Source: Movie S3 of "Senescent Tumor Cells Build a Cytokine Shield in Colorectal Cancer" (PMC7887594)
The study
The authors examine how senescent tumour cells in colorectal cancer relate to immune cells. Part of the work tests how T cells respond to different amounts of the chemokine CXCL12, whose receptor on T cells is CXCR4.

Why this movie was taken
It looks at actin in live cells during chemotaxis assays. Jurkat T cells (a human T cell line) sit on a fibronectin-coated chemotaxis chamber (mu-slide) in RPMI medium. The drawing at the top shows recombinant human CXCL12 being added to the reservoir on the right. Three panels, left to right: 0, 50 and 1000 ng/ml CXCL12. Green is SiR-actin, a live-cell probe for F-actin. Confocal microscope, 60x oil objective, 37°C, 5% CO2. The recording is stated to last 10 min; frame interval not given, no clock or scale bar shown.

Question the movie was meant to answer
Do the cells' actin, outline and protrusions differ between CXCL12 doses, and do any protrusions have a preferred direction?

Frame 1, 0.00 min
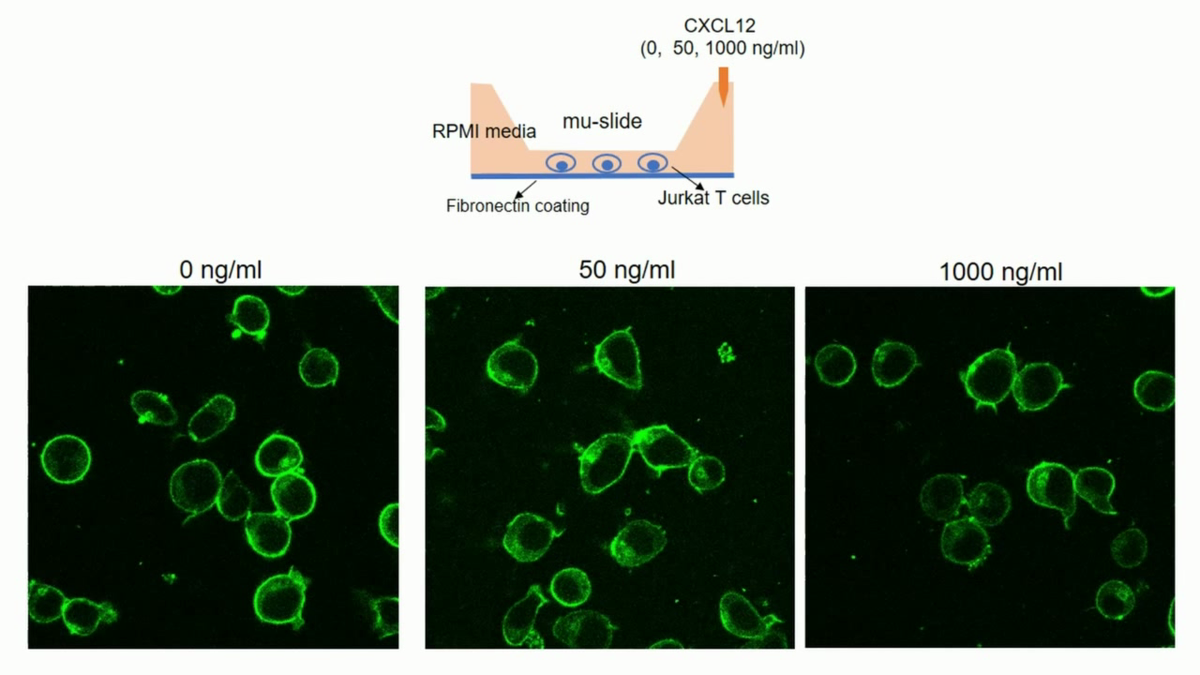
These Jurkat T cells are held up by a cortex of F-actin under the plasma membrane, which SiR-actin shows as a bright rim around a dark interior filled mostly by the nucleus. From other work, CXCL12 binding to CXCR4 signals through Gi to Rac and Cdc42. Arp2/3-driven actin then pushes out a front, while RhoA and myosin II contract the rear, and integrins grip the fibronectin. A gradient from the reservoir should bias where the front forms. Very high doses can saturate or internalise CXCR4, blunting direction sensing; CXCL12 is reported to attract thymocytes at low doses and repel them at high ones (PMC4732661).

At the start, most cells without CXCL12 keep a round, even cortex, though a few are elongated or carry small actin-rich ruffles. Such baseline activity is plausible because Jurkat cells lack PTEN and so keep PIP3 high. At 50 ng/ml more cells are egg- or teardrop-shaped, with spikes and a juxtanuclear actin patch, probably near the centrosome, where lymphocytes nucleate F-actin (PMC4802043). At 1000 ng/ml round cells sit beside spiky ones and a few with tapered tails.

Protrusions share no clear direction yet, but internal actin does: at 50 ng/ml it lies away from the reservoir in nearly every cell, at 1000 ng/ml in most, and without CXCL12 its direction is mixed. Migrating T cells carry the centrosome behind the nucleus (PMC2808253), so many cells may already have a rear facing away from the reservoir. The time since CXCL12 addition is not stated, and differences between fields could contribute.

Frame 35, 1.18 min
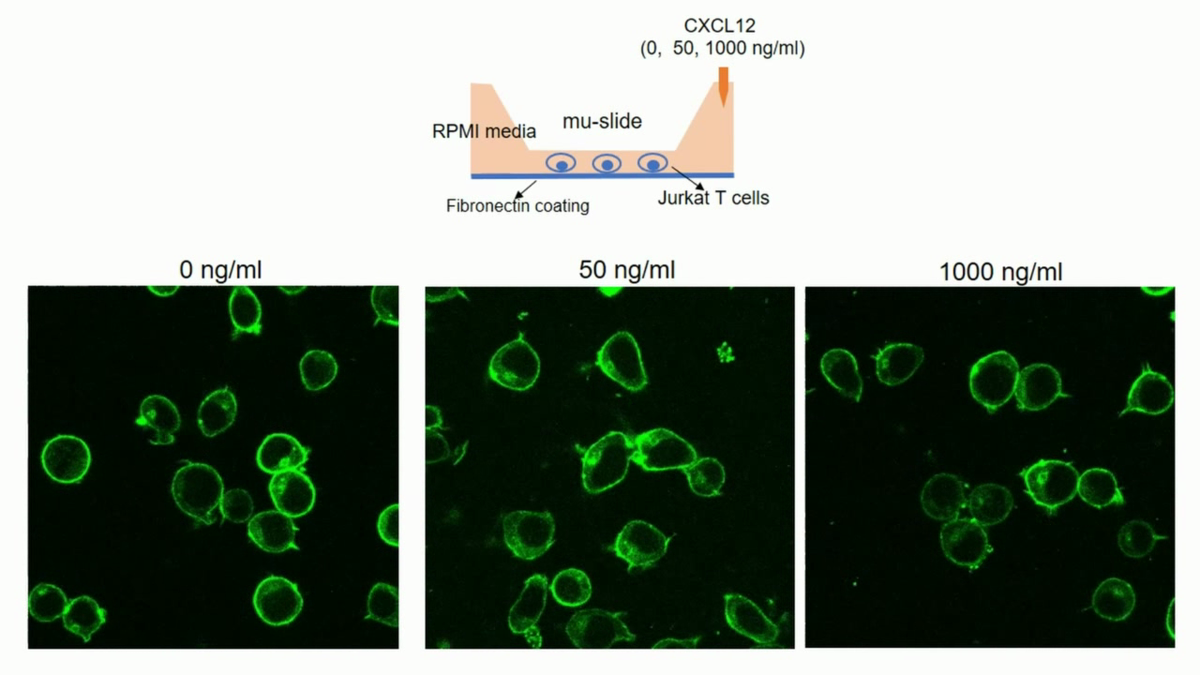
Jurkat cells at all three doses are rebuilding their cortex within tens of seconds without moving far, so protrusions form and collapse faster than the cells travel. This fits rapid actin turnover with local Rac/Arp2/3 pushing and myosin retraction, though neither is labelled here.

Without CXCL12, one cell loses its ruffled edge and rounds up, while another elongates with F-actin concentrated at one pole, so remodelling does not require added chemokine. At 50 ng/ml the egg and teardrop shapes and juxtanuclear actin patches mostly persist, but one cell withdraws its actin-rich projection and another sharpens a spike. At 1000 ng/ml a round cell draws out into a teardrop while a neighbour's tapered tail retracts within about half a minute, and several cells gain spikes.

A few high-dose spikes point toward the reservoir, but others point elsewhere. The cells look active rather than oriented, and the tapered tails noted earlier were partly transient shapes, not settled polarity.

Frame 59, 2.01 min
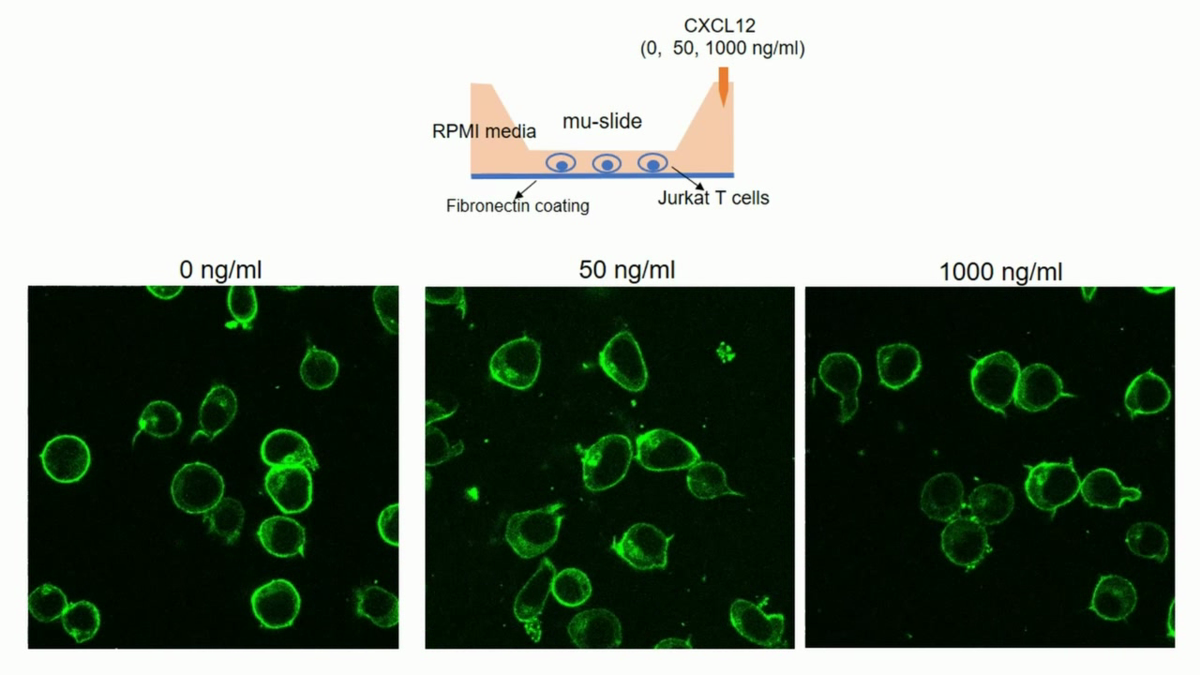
Jurkat cells are now concentrating actin remodelling at single sites, with large protrusions emerging while the cell bodies stay nearly in place. At 50 ng/ml, a smooth cell throws up an F-actin-lined finger within about ten seconds. The edge beside it then becomes multi-pointed and collapses into a dense, ruffled corner, which probably reflects a local burst of Arp2/3-driven assembly that failed to gain a stable grip on fibronectin. A small neighbour tapers to a point toward the reservoir.

At 1000 ng/ml, one cell progressively extends a necked, knob-ended process toward the reservoir, but another's teardrop end narrows into a similar process pointing elsewhere. Two spiky cells round up. The knobs could be pseudopods, uropod-like tails or blebs that have regained a cortex; without displacement, front and rear remain unclear.

Without CXCL12, two cells draw out thin tails and another fans a ruffle, while others stay round. The reservoir-facing protrusions are therefore suggestive, but too few to establish chemotactic bias.

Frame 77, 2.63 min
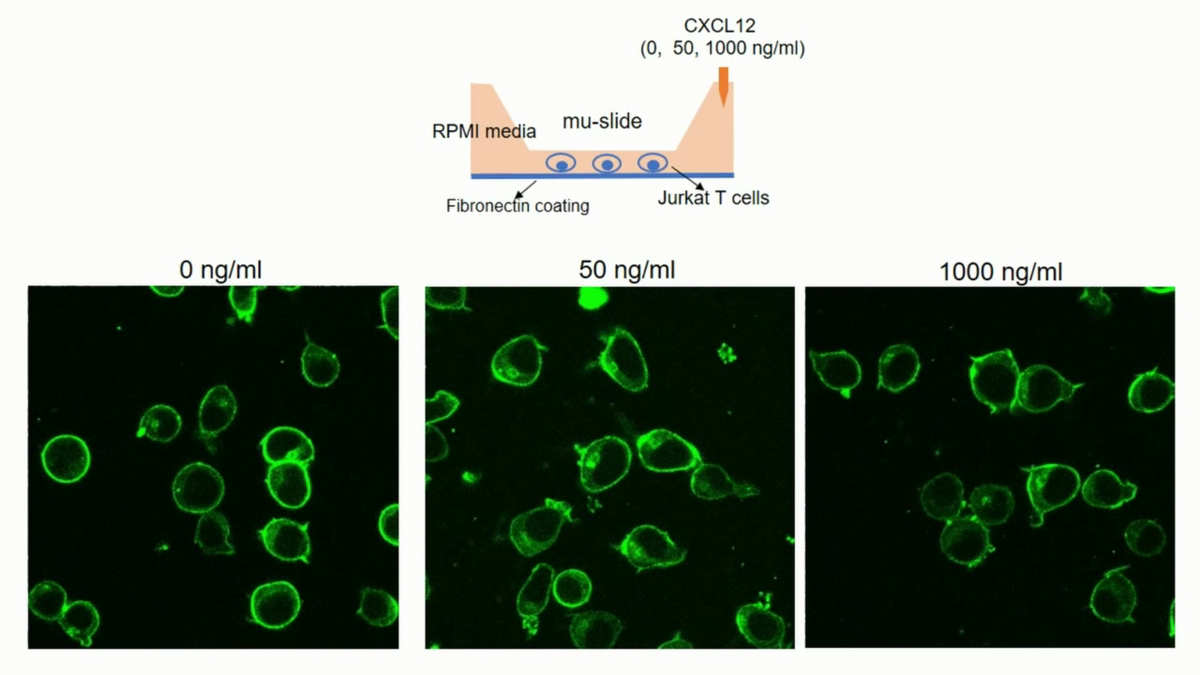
Jurkat cells at 50 ng/ml are now putting several actin-rich protrusions on their reservoir-facing sides, and those at 1000 ng/ml respond in opposite ways. At 50 ng/ml, the cell with the ruffled corner draws it into a thin horn obliquely toward the reservoir, which within about 20 s swells and folds into a ruffled knob. A spiky neighbour tapers the same way, the small pointed cell broadens its tip into a ruffle, and a cell at the far edge pushes out a lobe. Ruffling tips probably reflect branched actin assembly, making these more front-like than tails, and three of these bodies have begun to edge toward the reservoir.

At 1000 ng/ml, both knobbed processes shorten, whether facing the reservoir or not, so neither was a stable front. Yet one of a touching pair draws out a longer reservoir-facing taper. One cell draws a tail away and another sprouts opposing spikes, consistent with competing sites rather than one dominant front.

Without CXCL12, a tail retracts and a ruffle smooths, and a small cell slides out from between its neighbours by about half its diameter, partly away from the reservoir, with a multi-pointed edge. Crawling therefore needs no added chemokine. The bias at 50 ng/ml remains tentative, with few cells and one field.

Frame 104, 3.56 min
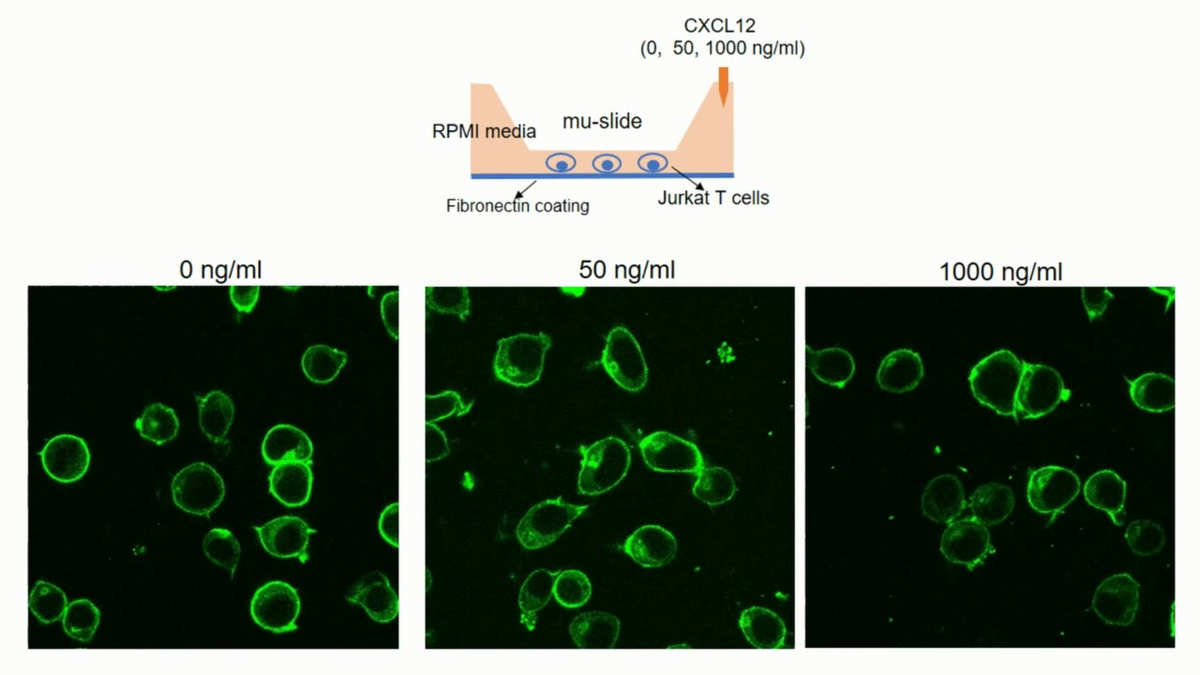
Jurkat cells at 50 ng/ml are now sorting into cells that keep a polarised site and cells that lose it. In the cell with the ruffled knob, the ruffle spreads, condenses within about 20 s into a dense F-actin cap, then gives way to a tapered tip on the same side as the body elongates obliquely toward the reservoir and shifts that way by about a fifth of a diameter. Repeated rebuilding there suggests a local polarity memory, perhaps sustained Rac activity. The far-edge cell sharpens its lobe. The small cell first stretches its reservoir-facing tip into a long process, then withdraws it, and its spiky neighbour rounds up.

At 1000 ng/ml, rounding dominates: several cells lose spikes or tails, one draws its pointed tip into an actin-rich knob, and another's reservoir-facing tip gives way to a tail pointing elsewhere. Receptor desensitisation could contribute, but is not measured.

Without CXCL12, the small cell that slid free pulls clear of its round neighbour, with dense F-actin on the side it left and a pointed end facing onward, so a front-rear axis can arise without added chemokine. Another cell swaps its thin spike for a reservoir-facing nub. Direction alone therefore cannot distinguish chemotaxis from spontaneous protrusion.

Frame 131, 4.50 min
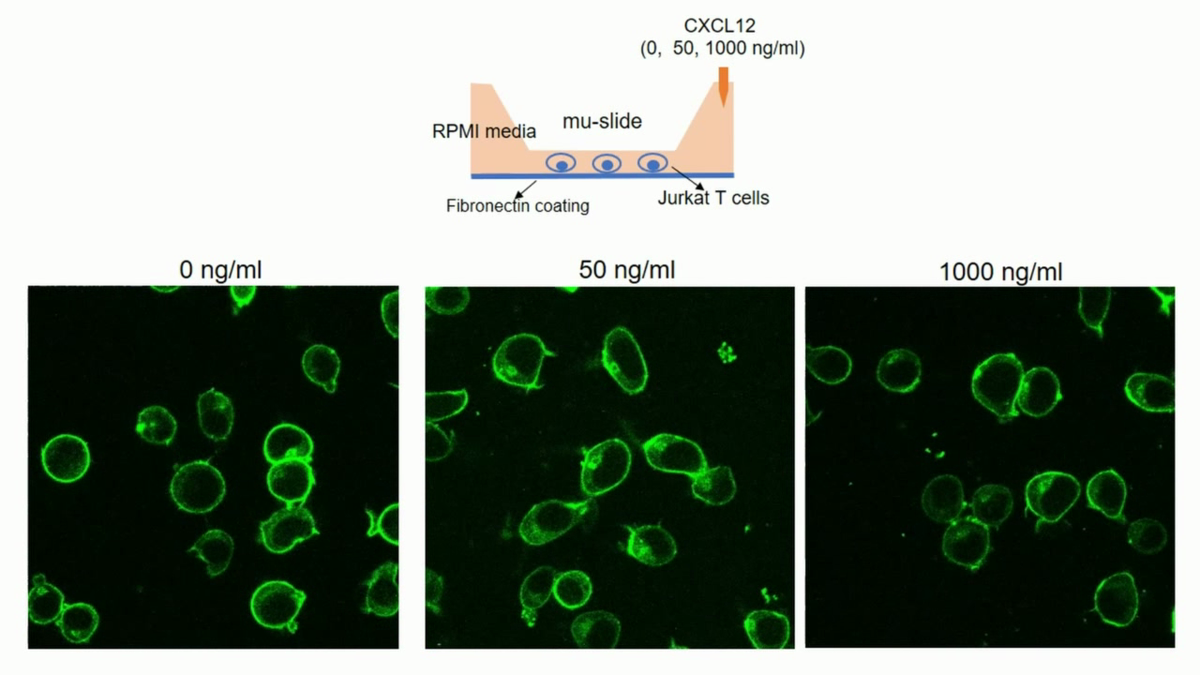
Jurkat cells without CXCL12 are now relocating their protrusive sites, which shows how much of this actin activity is spontaneous. The cell with the reservoir-facing nub resorbs it within about 20 s, rounds up, then builds a new nub roughly a quarter-turn away. An edge cell sends a forked protrusion away from the reservoir, and a two-horned cell buckles and touches its neighbour. A plausible basis is excitable Rac/Arp2/3 activity, with a new site arising once the old one collapses.

At 50 ng/ml, the elongated cell keeps its protrusive site: its tip stretches, curls and broadens near a neighbour, so contact may now help hold it there. Another cell's reservoir-side ruffle collapses, then two spikes emerge from that same flank. This supports local polarity memory, but a third cell sprouts spikes facing other ways.

At 1000 ng/ml, a knob and a tail are resorbed, but a cell entering from the edge advances with its ruffled, pointed end first and its broader body following, so the taper is its front rather than a tail. Most bodies move little in this interval, yet the elongated cell at 50 ng/ml now lies about half a diameter nearer the reservoir than at the start. Small steps are adding up even as protrusions come and go.

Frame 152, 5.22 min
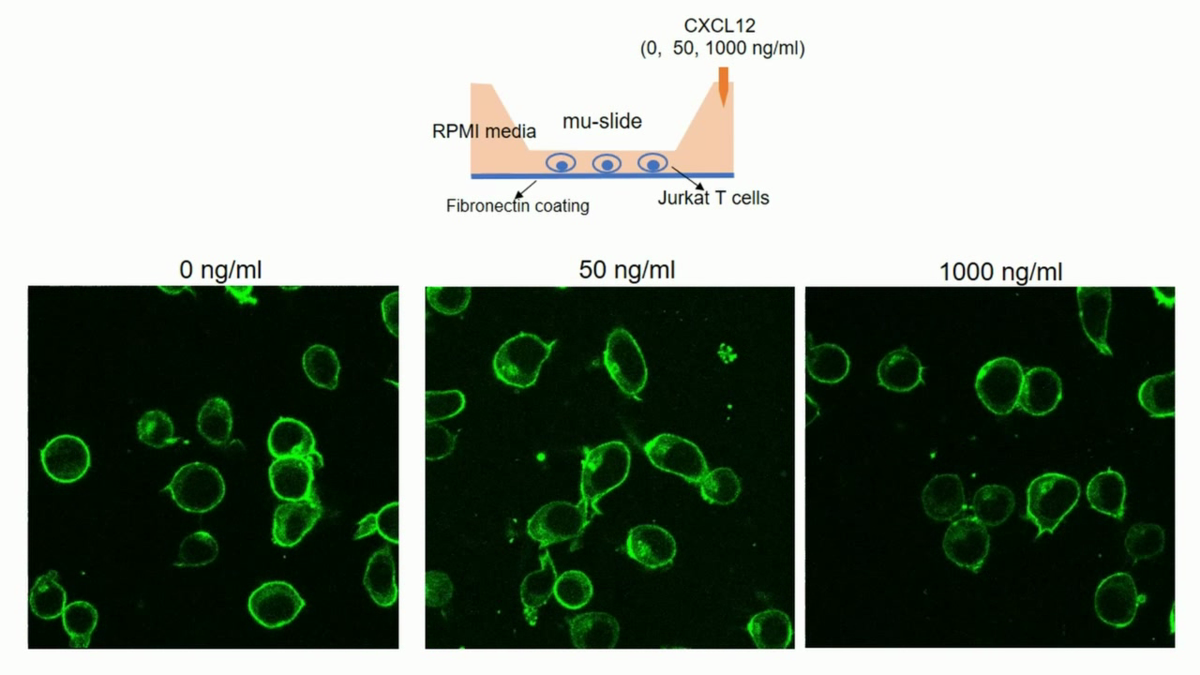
Jurkat cells at 50 ng/ml are now remodelling mainly where they meet neighbours, so contact competes with the gradient as an explanation for where protrusions form. The long-polarised cell's tip thins along its neighbour, then breaks into irregular projections as the body shortens; the neighbour tapers toward the same site. A cell below sends a narrow, kinked process up toward this pair within about half a minute. These could be adhesive tethers or exploratory protrusions, and ownership is unclear where they overlap. The cell with two spikes on its reservoir-facing flank loses the lower one but keeps and swings the upper, while the cell whose spikes faced other ways smooths out. Here the aligned site is the one that lasts.

Without CXCL12, the relocated nub is resorbed, while a stacked cell grows a curved process along its neighbour, so contact-associated protrusion needs no added chemokine. The forked edge protrusion persists, showing that persistence does not need it either. The small free cell crawls on, partly away from the reservoir.

At 1000 ng/ml, one cell throws a broad, curved F-actin flap from its lower edge and folds it within about half a minute into a spiky point. The edge cell keeps advancing behind its pointed front. This weakens my earlier reading that rounding dominates at this dose.

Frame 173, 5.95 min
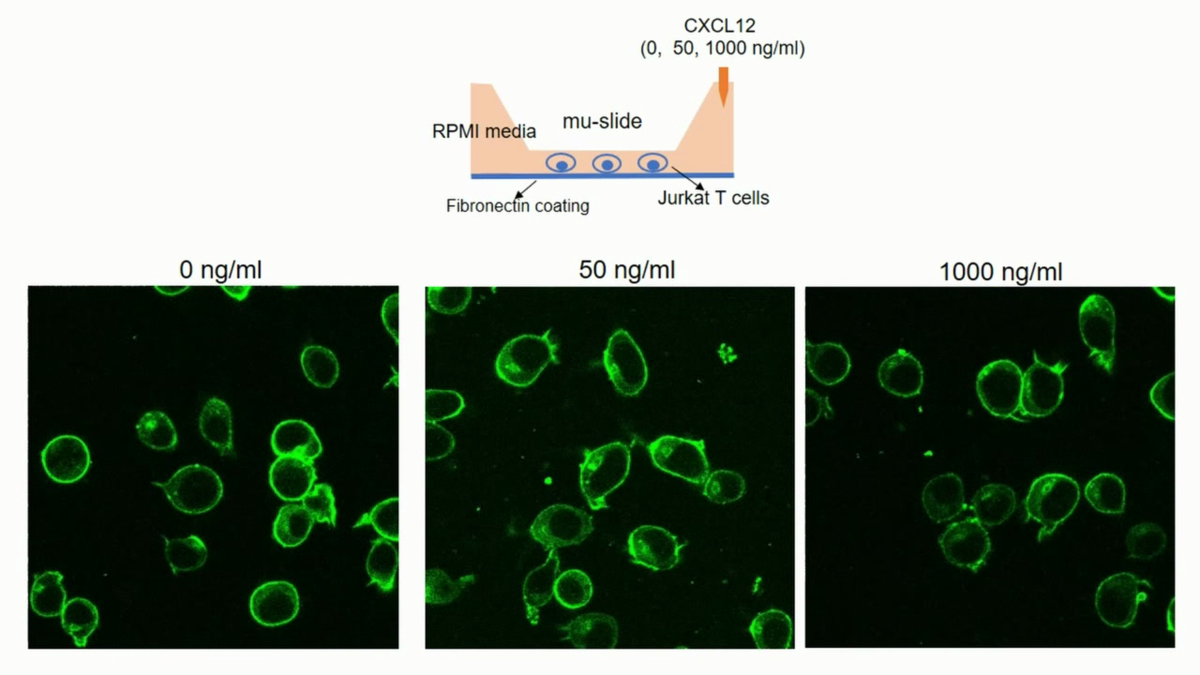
Jurkat cells without CXCL12 now make the largest protrusion of the interval, so a broad, actin-rich front needs no added chemokine. Where the lower two stacked cells meet, faint projections grow over about 30 s into a dense, folded sheet facing the reservoir side, while the lower cell's body becomes smaller and rounder. The sheet probably belongs to that cell and reflects branched actin assembly, though a cell coming into focus could contribute. Another cell draws a thin tail the opposite way, and the forked edge protrusion narrows to one point.

At 50 ng/ml, the cell with the lasting reservoir-facing spike adds spikes along that same flank, strengthening the case for local polarity memory. A cell entering from the side farthest from the reservoir throws a ruffled fan ahead of it toward the reservoir, then narrows it to a stalk, but another sprouts spikes on several sides.

At 1000 ng/ml, one paired cell raises several spikes away from its partner. The edge cell's body slides fully into view, its rounded, actin-rich rear following a tip that broadens into a ruffle, so this is crawling rather than a tail shortening. Protrusion size and direction still do not separate the doses.

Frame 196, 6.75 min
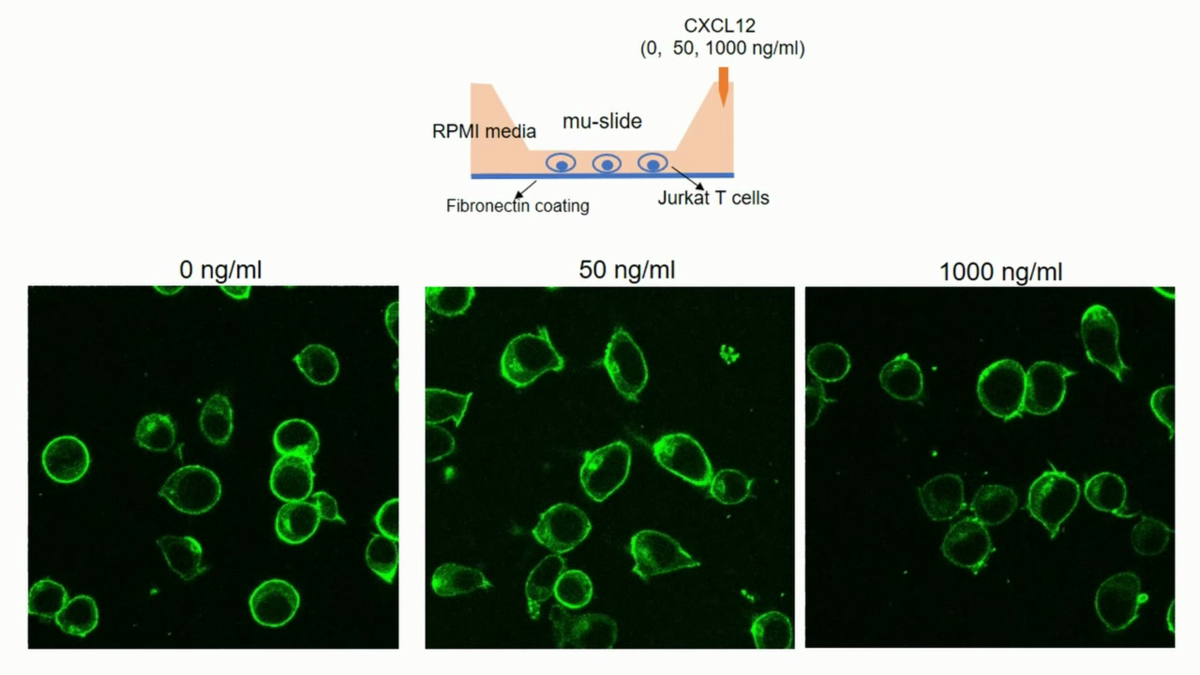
Jurkat cells at 50 ng/ml are now consolidating scattered spikes into fewer, broader reservoir-facing sites, the clearest directional agreement so far. A smooth cell at the far edge builds a blunt, actin-rich front with spiky corners within about 20 s and keeps it. The cell with the lasting flank spikes turns that flank into a ruffle, then a concave edge between two horns, while the multi-spiked cell resolves into one taper obliquely toward the reservoir. The newcomer below the far-edge cell crawls in the same direction, with a pointed front and dense F-actin gathered at its rear, the first cell here with an unmistakable front-rear axis. This fits one Rac/Arp2/3 site outcompeting others, perhaps biased by CXCR4, though another cell resorbs its lower tip.

Without CXCL12, the forked protrusion is resorbed and the large sheet collapses into a small, hollow-looking lobe with a reservoir-facing tail. Its cortex-like outline makes a separate cell more plausible, so my reading of it as the lower cell's front is less secure.

At 1000 ng/ml, the paired cell reduces its several spikes to one facing the reservoir, and another grows a thin process obliquely that way. The edge cell crawls on, its ruffled front sharpening again and its rear staying rounded.

